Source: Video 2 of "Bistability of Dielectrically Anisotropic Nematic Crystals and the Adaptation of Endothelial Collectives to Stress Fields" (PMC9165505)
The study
The authors grow confluent monolayers of primary human umbilical vein endothelial cells (HUVECs), expose them to unidirectional laminar flow in a parallel-plate bioreactor at low (1.4 Pa) or high (8 Pa) wall shear stress, and compare the collective behaviour with a physical model of liquid crystals.

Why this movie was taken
It belongs to the basic description of how a monolayer developed in static culture responds to the onset of flow. The plot in the movie indicates the 1.4 Pa condition. Top: greyscale transmitted-light view, apparently DIC, with no fluorescent marker evident. The white arrow most likely marks flow direction (left to right); scale bar 50 µm; clock in hours, starting at 00:00. Bottom: applied wall shear stress (Pa) against time (min, axis 0 to 600), drawn as the movie advances. The frame interval is not stated for this movie. The image panel is black in the last frame, so ignore it there.

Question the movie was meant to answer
How, if at all, do the shape, orientation and arrangement of cells in the monolayer change over hours at this wall shear stress?

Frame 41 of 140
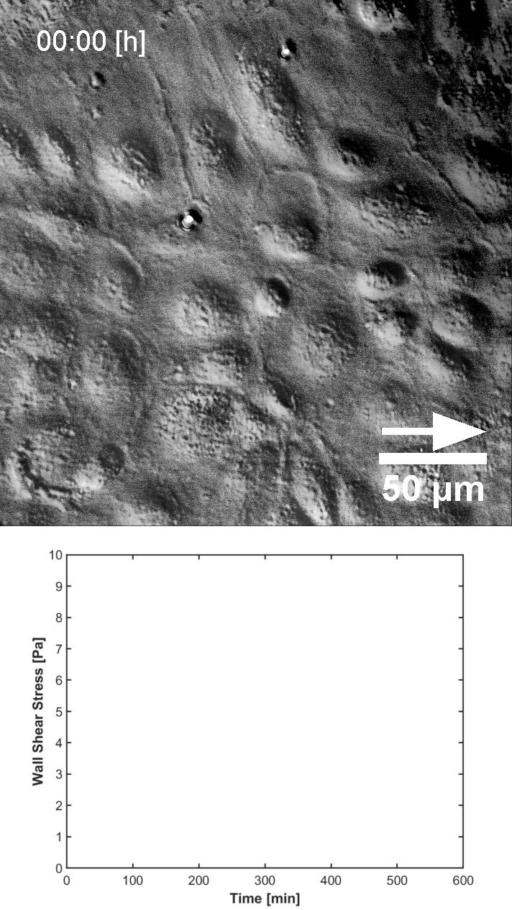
This is a confluent sheet of human umbilical vein endothelial cells, the cell type that lines vessels and forms the barrier between blood and tissue. Each cell is anchored to the substrate by focal adhesions and joined to its neighbours by VE-cadherin junctions linked to actin, so one cell can change shape or move only if its neighbours yield. From other work, endothelial cells sense shear through junctional complexes (PECAM-1, VE-cadherin, VEGF receptors), ion channels such as Piezo1 and the glycocalyx, and then remodel actin and adhesions over hours. The experiment asks whether 1.4 Pa, an artery-like load, makes this coupled sheet reorganise, and along which axis.

At time zero the shear trace is still empty, so this is the static-culture baseline. The cells are broad and flattened: DIC relief shows nuclear regions bulging above thin peripheral cytoplasm, surrounded by granules that are probably organelles and vesicles. Visible borders run in several directions, and no gaps are obvious. Some neighbouring cells share a slanted long axis oblique to the coming flow, which suggests small patches of local order from crowding, but the sheet shows no common alignment with the flow. Without labels, junctions and stress fibres cannot be assessed directly.

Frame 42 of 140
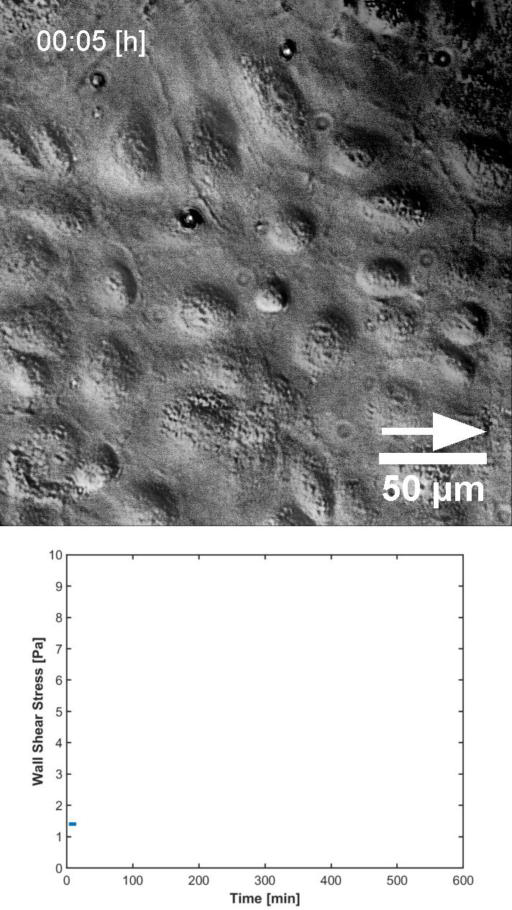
The monolayer has just come under load: the trace now reads about 1.4 Pa, and the sheet holds together without reorienting. Nearly every cell body can be matched beside the same neighbours five minutes earlier, yet many have moved by one to two micrometres, on average about 1 µm sideways across the flow, while specks stuck to the substrate stay fixed. Drag would push cells downstream, so they are probably crawling under their own power. The slanted cells keep their oblique axes and no gaps open, so adhesions and junctions are evidently bearing the drag.

Several overlapping cell margins, including the curved one near the centre, have faded, while the domes over the nuclei and their surrounding granules stand out more. Cells may have begun pulling in thin edges or ruffles, but a focus shift at flow onset could produce the same look, so I would not call it a shape response yet.

In other endothelial studies, calcium entry, nitric oxide release and Src and Rho-family GTPase signalling start within seconds to minutes of shear, whereas rebuilding stress fibres and adhesions takes hours. The cells are therefore probably sensing flow already, though this unlabelled view cannot show it.

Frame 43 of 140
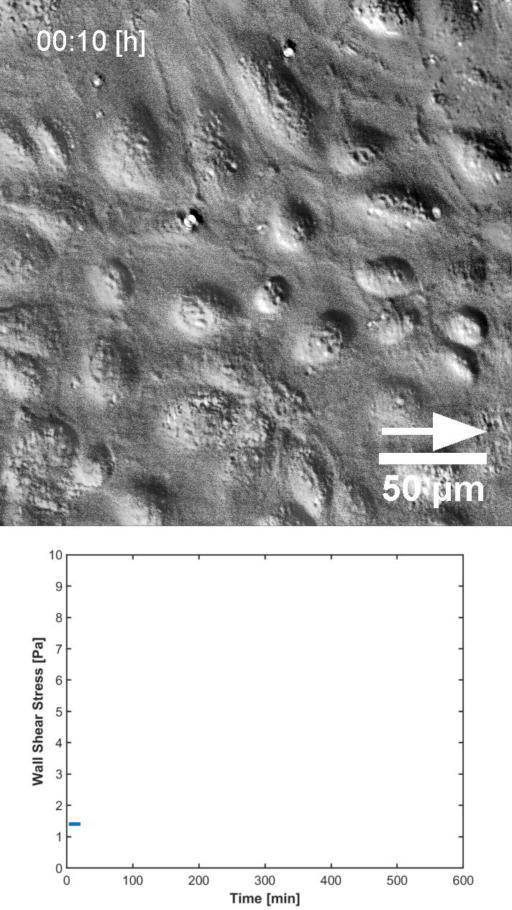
The monolayer is still bearing 1.4 Pa without changing its orientation. After another five minutes, nearly every nuclear dome sits beside the same neighbours, the slanted cells keep their oblique axes and no gaps open between cells. The sheet is not stationary, though: cell bodies keep creeping by a micrometre or so, mostly toward the same side of the flow as before. Cells moving together with neighbours kept suggests that junctions hold while adhesions turn over, and any early shear signalling has not yet become a visible change in cell direction.

Thin lines that look like cell margins or overlapping edges are again distinct between the upper cells. This weakens my earlier suggestion that cells had begun pulling in their edges: a focus shift around flow onset explains the fading better, although ruffling could contribute.

Inside the cells, granules beside several nuclei have changed their grouping. This is probably ordinary organelle traffic along microtubules, which takes seconds to minutes, but the refocusing also changes which granules are visible. The granules show no clear downstream shift relative to their nuclei, so I would not read this as flow-induced polarity.

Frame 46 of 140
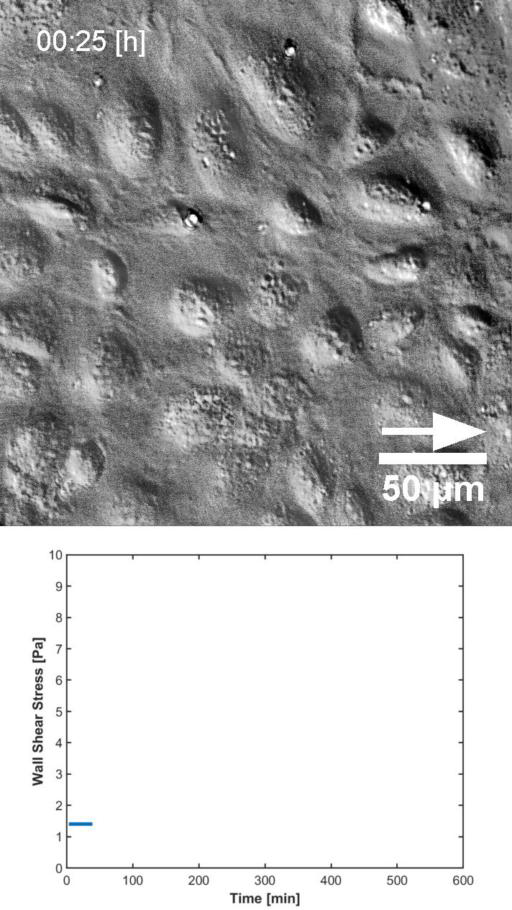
Individual cells are now changing shape under the steady 1.4 Pa while the sheet as a whole crawls sideways, and it is not yet turning toward the flow. The clearest shape change is a small, compact cell near the middle of the monolayer: it stayed domed for about five minutes, then flattened within ten into a broader patch where granules are visible. Its neighbours keep their relief, so a focus shift alone does not explain this. It is probably relaxing cortical tension and spreading, perhaps as a daughter cell finishing re-adhesion after division, though no division was seen.

Several nearby domes have also become lower or more elongated, including the rounded one near the downstream side. In other work, shear lowers and streamlines endothelial cells, usually over hours, so flow could contribute, but ordinary shape fluctuation remains possible. The new shapes share no axis: some domes lengthen obliquely, others nearly along the flow.

The movement does have a shared direction. Cells average about 8 µm/h across the flow toward one side, fastest in the upper part, past specks that stay fixed. Cells keep their neighbours and no gaps open, so this is probably collective migration of a junction-coupled sheet rather than passive drag, which would act downstream.

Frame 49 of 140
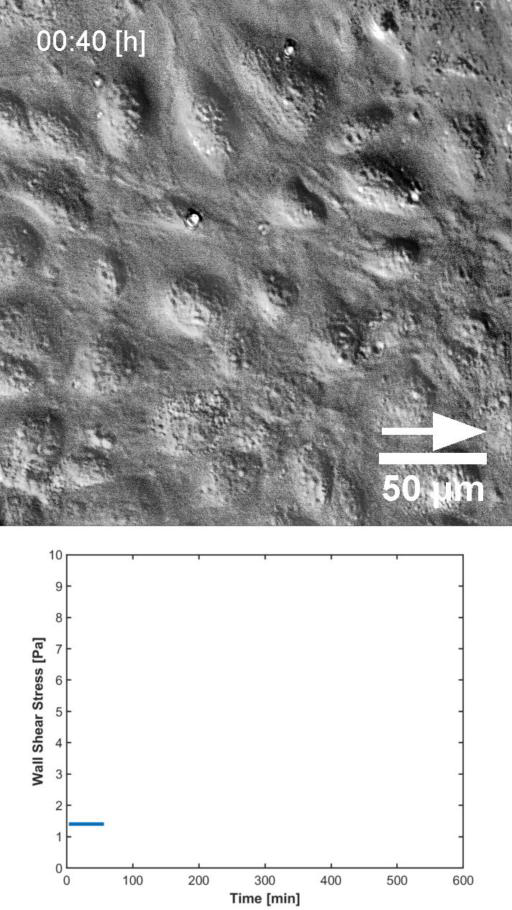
Individual cells keep raising and lowering their bodies under steady 1.4 Pa, still without a collective turn toward flow. The small cell near the centre, granular and flat at 25 min, has regained a distinct dome by 40 min. My earlier idea of a daughter cell settling down after division now looks unlikely; a reversible height change fits better. Its downstream neighbour does the opposite, losing its smooth dome within about ten minutes and becoming a low, granular patch. A rounded cell near the lower upstream edge also flattens.

Because neighbouring cells change in opposite directions, neither a focus shift nor uniform squashing by drag explains this well. Probably local actomyosin contraction and spreading are shifting cell volume and nuclear height; flow may be stimulating them, but I can't separate that from baseline activity here.

An upper cell has sharpened into an oblique ridge, matching its neighbours' axis rather than the flow. The sheet also keeps crawling sideways across the flow, slightly slower than before, and the upper domes slide past fixed specks. Cells move with their neighbours and no gaps are evident, so inherited local order and the cells' own migration still outweigh any flow cue.

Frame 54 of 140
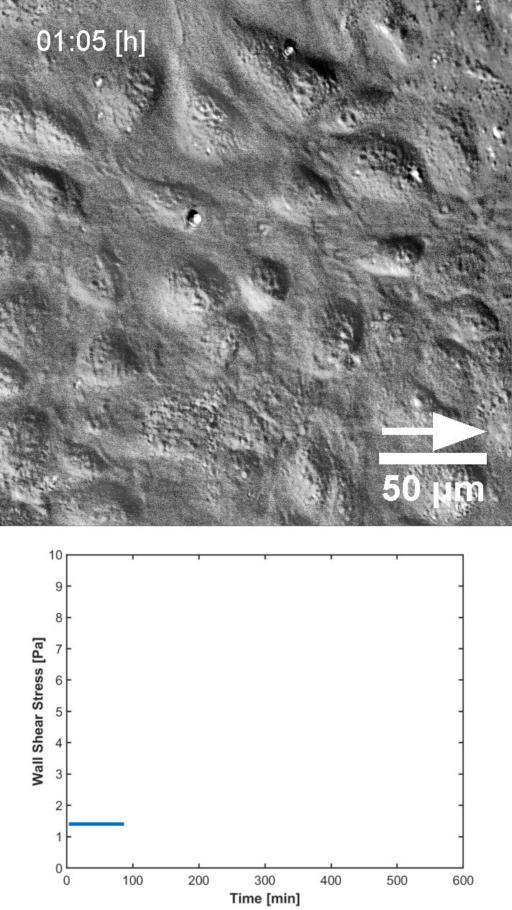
The monolayer is still cycling the height of individual cells at a steady 1.4 Pa, and an hour under flow has not given it a shared axis. The small central cell steepens to its sharpest relief at 50 to 55 min, then softens slightly. Its downstream neighbour, flat and granular at 40 min, regains a dome by about 55 min, so that flattening was also reversible. A cell above them sinks to a faint oblique slope over ten minutes and partly recovers by 65 min.

These unsynchronised cycles fit local actomyosin contraction and relaxation, probably with nuclear and cytoplasmic shifts, better than steady streamlining by drag.

The new shapes disagree in direction: one small cell lies nearly along the flow, the recovered dome stands steeply across it, and a larger upstream-facing ridge has broadened and rounded. The sideways crawl continues, and some upper cells have now moved roughly 20 µm across the flow since it began, without visible gaps. Their steep cross-flow slant is softening at the same time, perhaps as their migration changes direction. Any shear-driven cytoskeletal remodelling has not yet become collective.

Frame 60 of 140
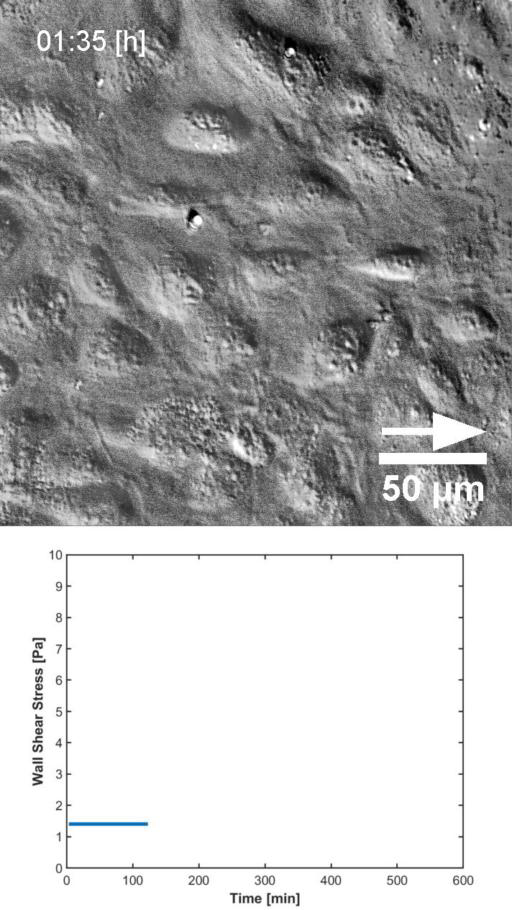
Cells are beginning to reshape along the flow, and enough of them do so that the sheet gains its first measurable streamwise bias, though it is not yet aligned. The small central cell draws into a compact dome by about 75 min, tilts its long axis toward the flow by 80 min, then sinks into a low, elongated mound by 95 min. Above and upstream of it, a cell that had been migrating sideways with a broad oblique slope becomes a distinct oval lying nearly along the flow, and the already streamwise cell further downstream stretches into a narrower ridge.

Probably the cells are reorganising actomyosin tension and adhesions, with nuclei and cell bodies turning along the new force axis. Drag alone should act at once, so the delay favours an active response. The sideways crawl of the sheet meanwhile fades to about 3 µm/h, which fits cells giving up an old migration axis as they take on a new shape. The central cell has reversed its height before, so its change may not last.

Other cells stay oblique or steep, and the large granular cell above loses relief without turning. No clear gaps open, so reorientation is proceeding cell by cell within an intact sheet.

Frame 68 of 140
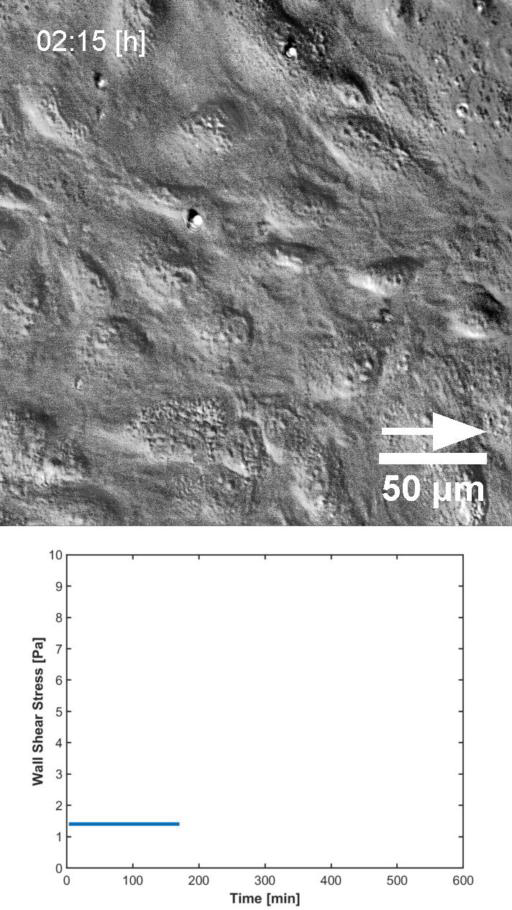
The sheet is holding the modest streamwise bias it has gained, but individual cells are not: over these 40 minutes some keep a streamwise shape, while others lose it or settle on oblique axes. The upper oval cell, which lay nearly along the flow, holds its relief until about 110 min, then sinks into a faint, granular, slightly oblique patch. Its turn was not a lasting alignment.

The small central cell does better, staying low and streamwise throughout, though it compacts by 135 min. The streamwise cell next downstream remains elongated but broadens from a narrow ridge into a tilted lens. The large granular cell above draws out obliquely, with a slanted slope and thin margins sharpening beside it from about 115 min, which suggests that margins there are being remodelled or pulled.

Because gains in the middle offset losses above, shear probably biases actomyosin remodelling across the sheet while tension and crowding decide which cell follows. The cells still crawl a few micrometres an hour but keep their neighbours without visible gaps, so the sheet stays coupled and only weakly ordered along the flow.

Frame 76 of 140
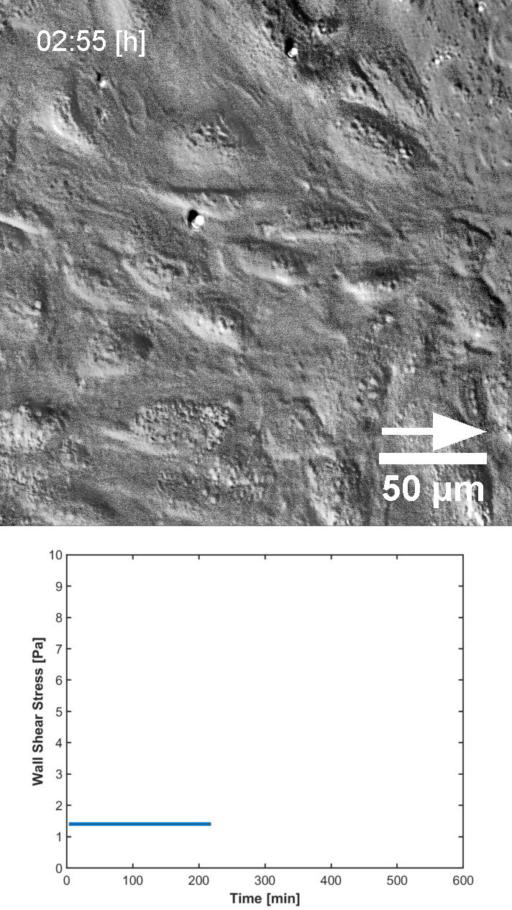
Neighbouring cells in the middle of the monolayer are elongating on similar axes, and streamwise edges are also gaining in the lower upstream part, so order along the flow is growing in more than one place, though not yet across the sheet. The small central cell stretches from a compact dome into a low streamwise spindle between about 140 and 155 min, then tilts slightly oblique. Below and upstream of it, a cell with little relief steepens into a long oblique mound by 175 min, as its upstream neighbour narrows on a similar slant. Above the central cell, a thin granular body draws out almost parallel to the flow.

These cells share a shallow tilt between the older oblique axis and the flow. Probably shear biases actomyosin and adhesion remodelling while junctional tension and packing make neighbours compromise on direction, but the heights have reversed before.

Elsewhere, the large granular upper cell broadens while staying oblique, and margins near the lower downstream side shift yet still run steeply across the flow. No clear gaps open, so cells are reshaping while the sheet stays continuous.

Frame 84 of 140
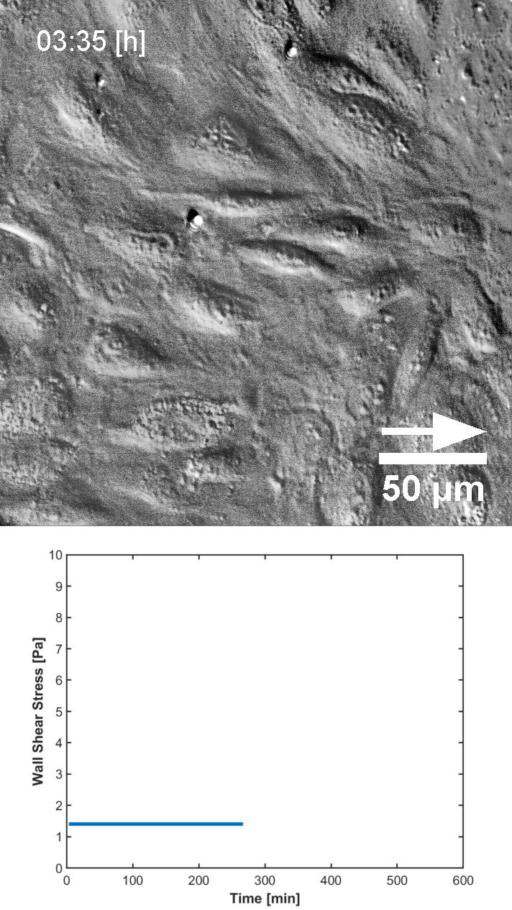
The near-streamwise cells in the middle of the monolayer are strengthening their order, though the sheet as a whole still isn't aligned. The small central cell elongates mainly at its downstream end while its upstream end stays nearly fixed. It sharpens from about 195 min into a narrow lens tilted slightly off the flow. The thin granular cell just above it rises into a low mound on a similar axis, and a ridge upstream of both lengthens downstream along the flow.

One-ended extension suggests the cell is building new adhesions downstream while keeping upstream ones, perhaps through shear-biased Rac and actin assembly; I can't see either here.

Other cells don't follow. The streamwise cell next downstream flattens into a granular patch, losing its shape again. Further down, a slender cell whose low edge already lay across the flow gains relief from about 190 min and sharpens almost at right angles to the flow, probably held there by its neighbours' packing and tension. Streamwise order in the middle and cross-flow order downstream are thus growing side by side. No clear gaps open, so both develop within a coupled sheet.

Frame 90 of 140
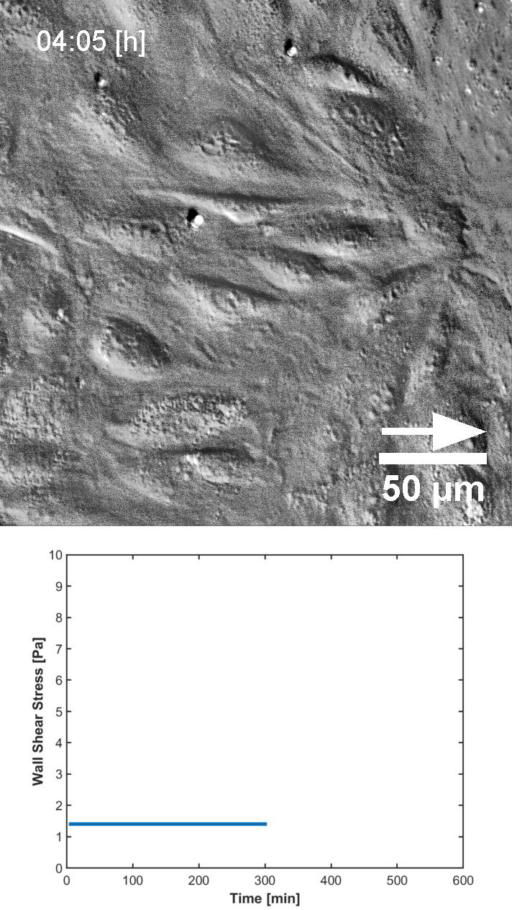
The sheet is at its most streamwise so far: the middle patch keeps its axis while its cells continue to change shape and height, and cells on the lower upstream side have joined it. The small central cell, which earlier lengthened downstream, now pulls in its upstream end by about 03:50, then flattens into a granular mound set slightly further downstream. Extending at one end and then shortening at the other suggests a small downstream crawl, with rear adhesions released under actomyosin tension, though shifting contents could look similar. The cell above it rises into a clear dome by 03:50 to 03:55, then sinks into a longer, lower body along the flow.

The cell just upstream of the pair draws out on a similar shallow slant, and a streamwise edge sharpens among the lower granular cells by 04:05.

Downstream, the slender cross-flow cell broadens and loses relief without turning, yet it too edges downstream, moving at right angles to its long axis. Its tip meets streamwise and oblique margins, so neighbours with conflicting axes probably hold its direction there. No clear gaps open, and an oval dome sharpening at the lower upstream side remains oblique.

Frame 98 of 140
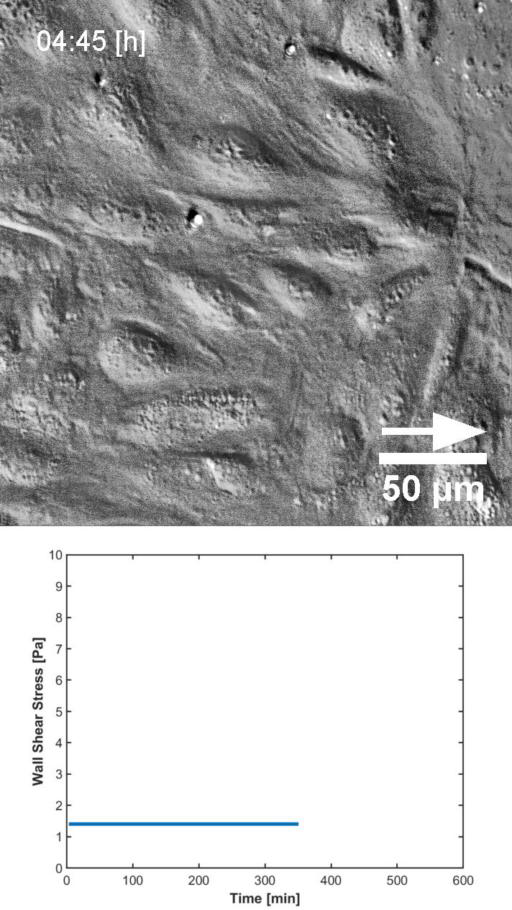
The middle patch is losing some of its streamwise order and the sheet slips slightly from its best alignment, so 1.4 Pa has still not locked in an axis. The small central cell, low and granular at 04:05, gathers into a compact dome by 04:40 with a distinctly oblique axis, while its upstream neighbour steepens on a similar slant. The cell above holds its streamwise lens until about 04:25, then sinks into a granular patch.

Further downstream, where several cells meet, the upper cell's jagged margin smooths into a curved lobe by 04:20, then straightens across the flow by 04:45. Another margin sharpens at the same meeting point. The slender cross-flow cell below narrows into a straighter ridge while its body travels about 10 µm downstream, broadside on. A cell moving with the flow while lying across it shows that migration and shape can follow different axes.

Probably actomyosin is tightening these connected borders, perhaps with overlapping edges sliding, and this local tension opposes flow alignment; junctional actin isn't visible. No clear gap opens, so the sheet remodels its contacts while staying coupled.

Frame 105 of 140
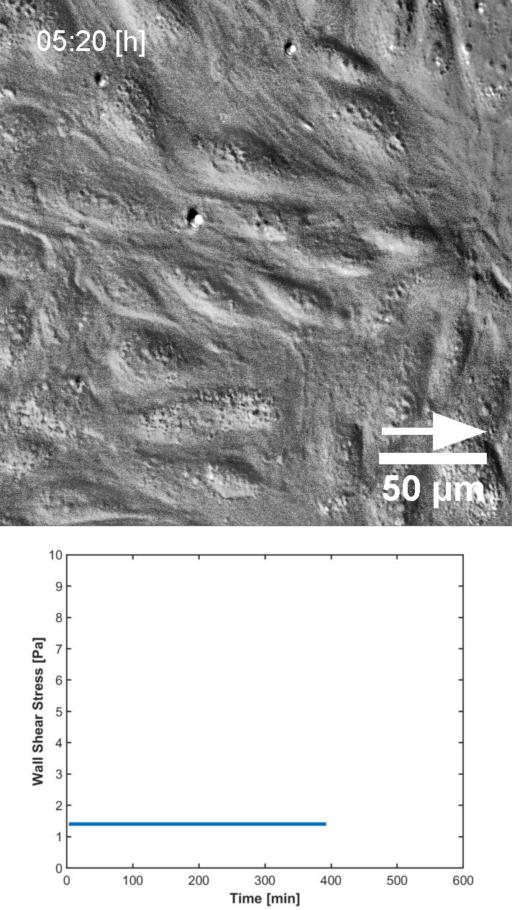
The monolayer is rebuilding its contacts more than its overall direction. Where several cells meet downstream, the upper cell's blunt cross-flow margin draws out by about 05:00 into a low streamwise ridge. The meeting point then shifts sideways across the flow between about 05:00 and 05:15, and the dark margin beyond it loses contrast. That change of direction revises my earlier picture of local tension only opposing alignment. Probably junctions are being remodelled under unequal actomyosin pull from neighbours.

Further upstream, the domed oval cell flattens into a granular patch from about 05:10 while curved margins sharpen around it. Another thin edge, below the central pair, extends downstream and bends across the flow. These may be lamellae sliding over or under neighbours, letting cells reshape without opening a gap.

The central cell and its upstream neighbour stay oblique but lengthen. The slender cross-flow cell widens without turning, so conflicting axes persist beside the streamwise ridges and the sheet is still only partly ordered.

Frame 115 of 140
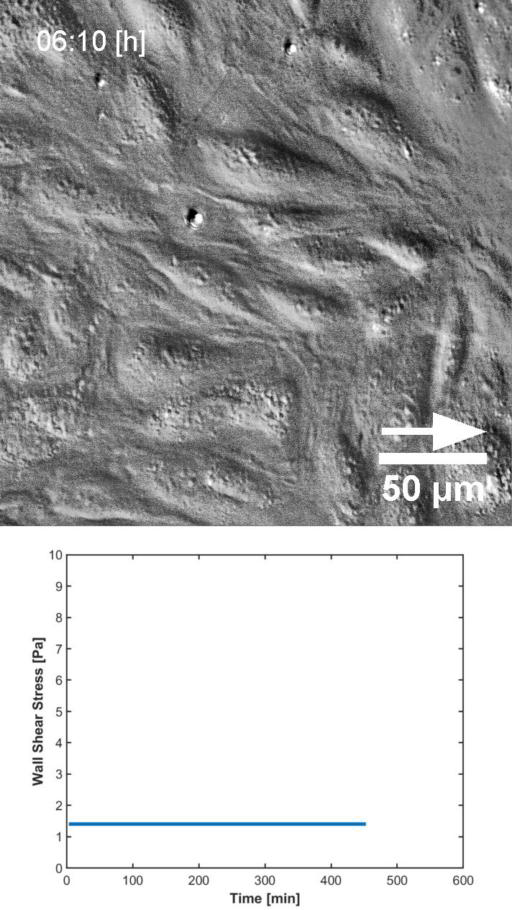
The monolayer is sorting into neighbouring domains with different axes instead of adopting the flow axis throughout. In the middle patch, the central cell and its upstream neighbour keep a shallow oblique slant, and the neighbour stretches into a longer, narrower body. The large cell above them gains relief and becomes a smooth lens on a similar tilt. The low streamwise ridges beside the downstream meeting point gather by about 05:45 into one oblique dome, so their alignment was temporary.

Just downstream, the slender cell narrows again into a sharp ridge almost across the flow by 06:10. Fine parallel lines running across the flow beside the bent margin below the central pair are probably stress fibres or membrane folds under tension. On the upstream side of those lines, the large streamwise granular cell crawls about 10 µm downstream and comes up against them. Local actomyosin tension and packing could thus sustain this cross-flow domain against both the shear cue and an advancing neighbour.

The boundary between domains stays put with no clear gap, although the dark area at the meeting point fades. This resembles a liquid-crystal defect, but the pattern here is only suggestive.

